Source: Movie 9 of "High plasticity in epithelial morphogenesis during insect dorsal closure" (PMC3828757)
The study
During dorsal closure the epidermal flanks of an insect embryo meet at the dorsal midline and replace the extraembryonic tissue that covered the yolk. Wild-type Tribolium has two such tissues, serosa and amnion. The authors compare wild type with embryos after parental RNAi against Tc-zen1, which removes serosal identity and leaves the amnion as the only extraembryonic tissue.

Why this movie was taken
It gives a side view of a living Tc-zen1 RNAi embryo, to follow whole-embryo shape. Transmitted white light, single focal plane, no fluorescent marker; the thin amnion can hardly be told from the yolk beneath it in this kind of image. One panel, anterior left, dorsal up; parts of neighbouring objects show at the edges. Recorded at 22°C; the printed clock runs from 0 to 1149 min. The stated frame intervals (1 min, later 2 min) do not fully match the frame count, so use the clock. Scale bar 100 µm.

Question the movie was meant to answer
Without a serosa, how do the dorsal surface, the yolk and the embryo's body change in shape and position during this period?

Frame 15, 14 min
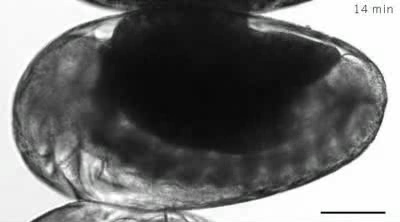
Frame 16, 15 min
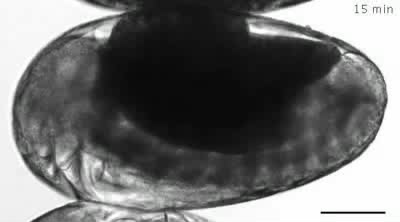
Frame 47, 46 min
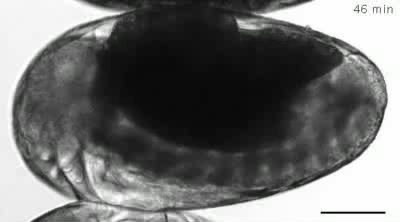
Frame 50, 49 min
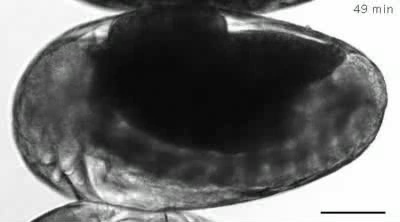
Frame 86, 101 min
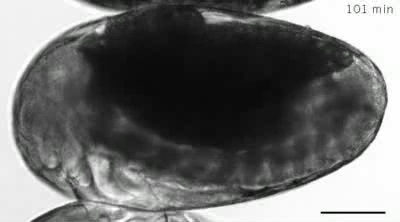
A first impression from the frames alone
The opening runs tailward while the yolk bulge moves headward. From 46 to 49 min a small clear pocket against the bulge becomes a channel along most of the posterior yolk, about 100 µm in 3 min, while the bulge's rear face moves about 20 µm toward the head. The notes report the same front-to-back order at 97-99 min. Inference: a contraction wave could start near the bulge and spread backward while pulling material toward its origin. A passive fluid wedge peeling yolk off the shell would give the same front without active cells.

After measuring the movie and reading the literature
Beetle embryo's back pulses change their running order
In one beetle embryo lacking its outer membrane, all four early pulses that pulled the yolk surface off the eggshell ran from the yolk bulge toward the tail as the bulge crept headward, whereas ten of twelve pulses measured from about three and a half hours on ran tail to head over the same stretch.

What is untested comes first. No cells are visible, so whether amnion contraction leads the opening cannot be decided, and only one embryo was filmed fast enough to show order.

The event itself is real. From 46 to 49 min a clear pocket behind the yolk bulge deepens and its tailward end advances from 94 to 183 µm along the shell, while the bulge's rear face moves about 27 µm headward. The rear face peaks at 50 min and then recoils by more than half, leaving a net step of about 15 µm. Shell, belly and tail stay within 0.1 px.

The first reader missed that the tail end closes before it opens. A thin gap near the tail disappears by 47 min and the yolk bulges outward at both ends. Yolk is squeezed from the pit in both directions; a travelling cell contraction is therefore not required. Pulse 1 opens almost at once over much of its length, and pulse 4 has a break in the gap, which also fits flow as well as a wave.

Order is consistent early: 4 of 4 pulses run tailward, and pulses 1 and 2 do so when thinned to 2-min sampling. Over the whole dorsum, 11 of 20 later pulses run headward in every setting. Part of that came from measuring tissue newly exposed as the bulge withdrew. In the columns used for the early pulses, the 123 min pulse is still tailward, pulses at 133-207 min are mostly synchronous or mixed, and 10 of 12 at 219-431 min run headward, two mixed. The change is thus real in this embryo but gradual.

The late pulses match the posterior-to-anterior waves the authors describe. Tailward pulses at the bulge stage were not found in their text, in Figs 1, 3, 4, 6 and 7, or in Fig. S3. Their F-actin-rich, inward-pulling crease makes the crease a plausible source for the first four pulses. It is not a likely source later, since by then the opening starts well tailward of the remaining bulge. A 2025 light-sheet study reports tailward membrane waves in wild-type embryos, mostly before rupture, so a tailward sense is known in the species in another setting.

What is left as new is narrow: tailward order in four bulge-stage pulses of a serosa-less embryo, turning later to the known direction. The failing embryo filmed on the same slide is a natural second case; amnion cells imaged every 15-30 s would separate active contraction from flow.

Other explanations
1. Purely passive spread (about 40%, overlaps the best reading for the tailward part): one contraction at the pit, yolk squeezed tailward and back, fluid filling behind. For: far gap closes before opening; tail tip moves out; fastest spread in pulse 1, where a thin channel already existed. Against: it does not by itself explain later headward order in the same columns, but later pulses may differ in their source.
2. Active tailward contraction wave of amnion cells, as first proposed (about 20%): speed 31-71 µm/min overlaps the later headward fronts; no cell contraction is visible.
3. Embryo body movement squeezing the yolk (about 8%): belly and tail regions moved at most 0.1 px during the four pulses; the head moved 0.2-1.1 px during pulses, so a head contribution is not excluded.
4. Drift, focus or compression (under 3%): eggshell fixed within 0.1 px; events last several frames.
5. Change of measured region making a false reversal: partly true. Over x>=250 the 133-207 min pulses lose most of their headward slope, so the first version's reversal by about 159 min was too early. From 219 min it survives.

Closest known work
PMC3828757 (source, opened): same embryo; posterior-to-anterior waves and headward bulge migration. Left as new: tailward order in the four bulge-stage pulses and its later change.
PMC12538966 (opened in part), nearest outside paper: wild-type Tribolium membrane waves start anterodorsally and run posteroventrally, repeatedly before rupture; one post-rupture wave was detected in the embryo analysed. Same: general tailward sense, abrupt contraction and longer relaxation. Differs: serosa present, mostly earlier stage, no yolk bulge. No speeds found in the passages read.
PMC4786423 (opened in part): slow, ruffling amnion withdrawal after Tc-zen1 RNAi; no pulse order in the passages read.
PMC11274815 (opened in part): Tc-zen1 dilution series; no pulses in the passages read.
Mahr 1960, Cobben 1968, Panfilio & Roth 2010: cited by the source for posterior-to-anterior waves; not read.

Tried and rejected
- Reversal by about 159 min, claimed in my first version: weakened by the same-column test; now placed at 219 min and later.
- Crease as source of all pulses: dropped; claimed only for the first four.
- Column-wise dark-edge tracing failed at x=305-320; replaced by a straightened view.
- First slope fit gave false headward slopes for pulses 1, 2 and 107, because the retreating rear face uncovers columns late; columns excluded in a check.
- Quiet-window fits with 5 columns gave slopes up to +1.6, as large as pulse 1, so only fits with 6 or more columns are used; pulse 1 is the weakest early case.
- Optical flow on other movies returned nothing; block correlation lags were unstable and lacked a synthetic control.
- Rear-face tracking after about 145 min is unreliable.

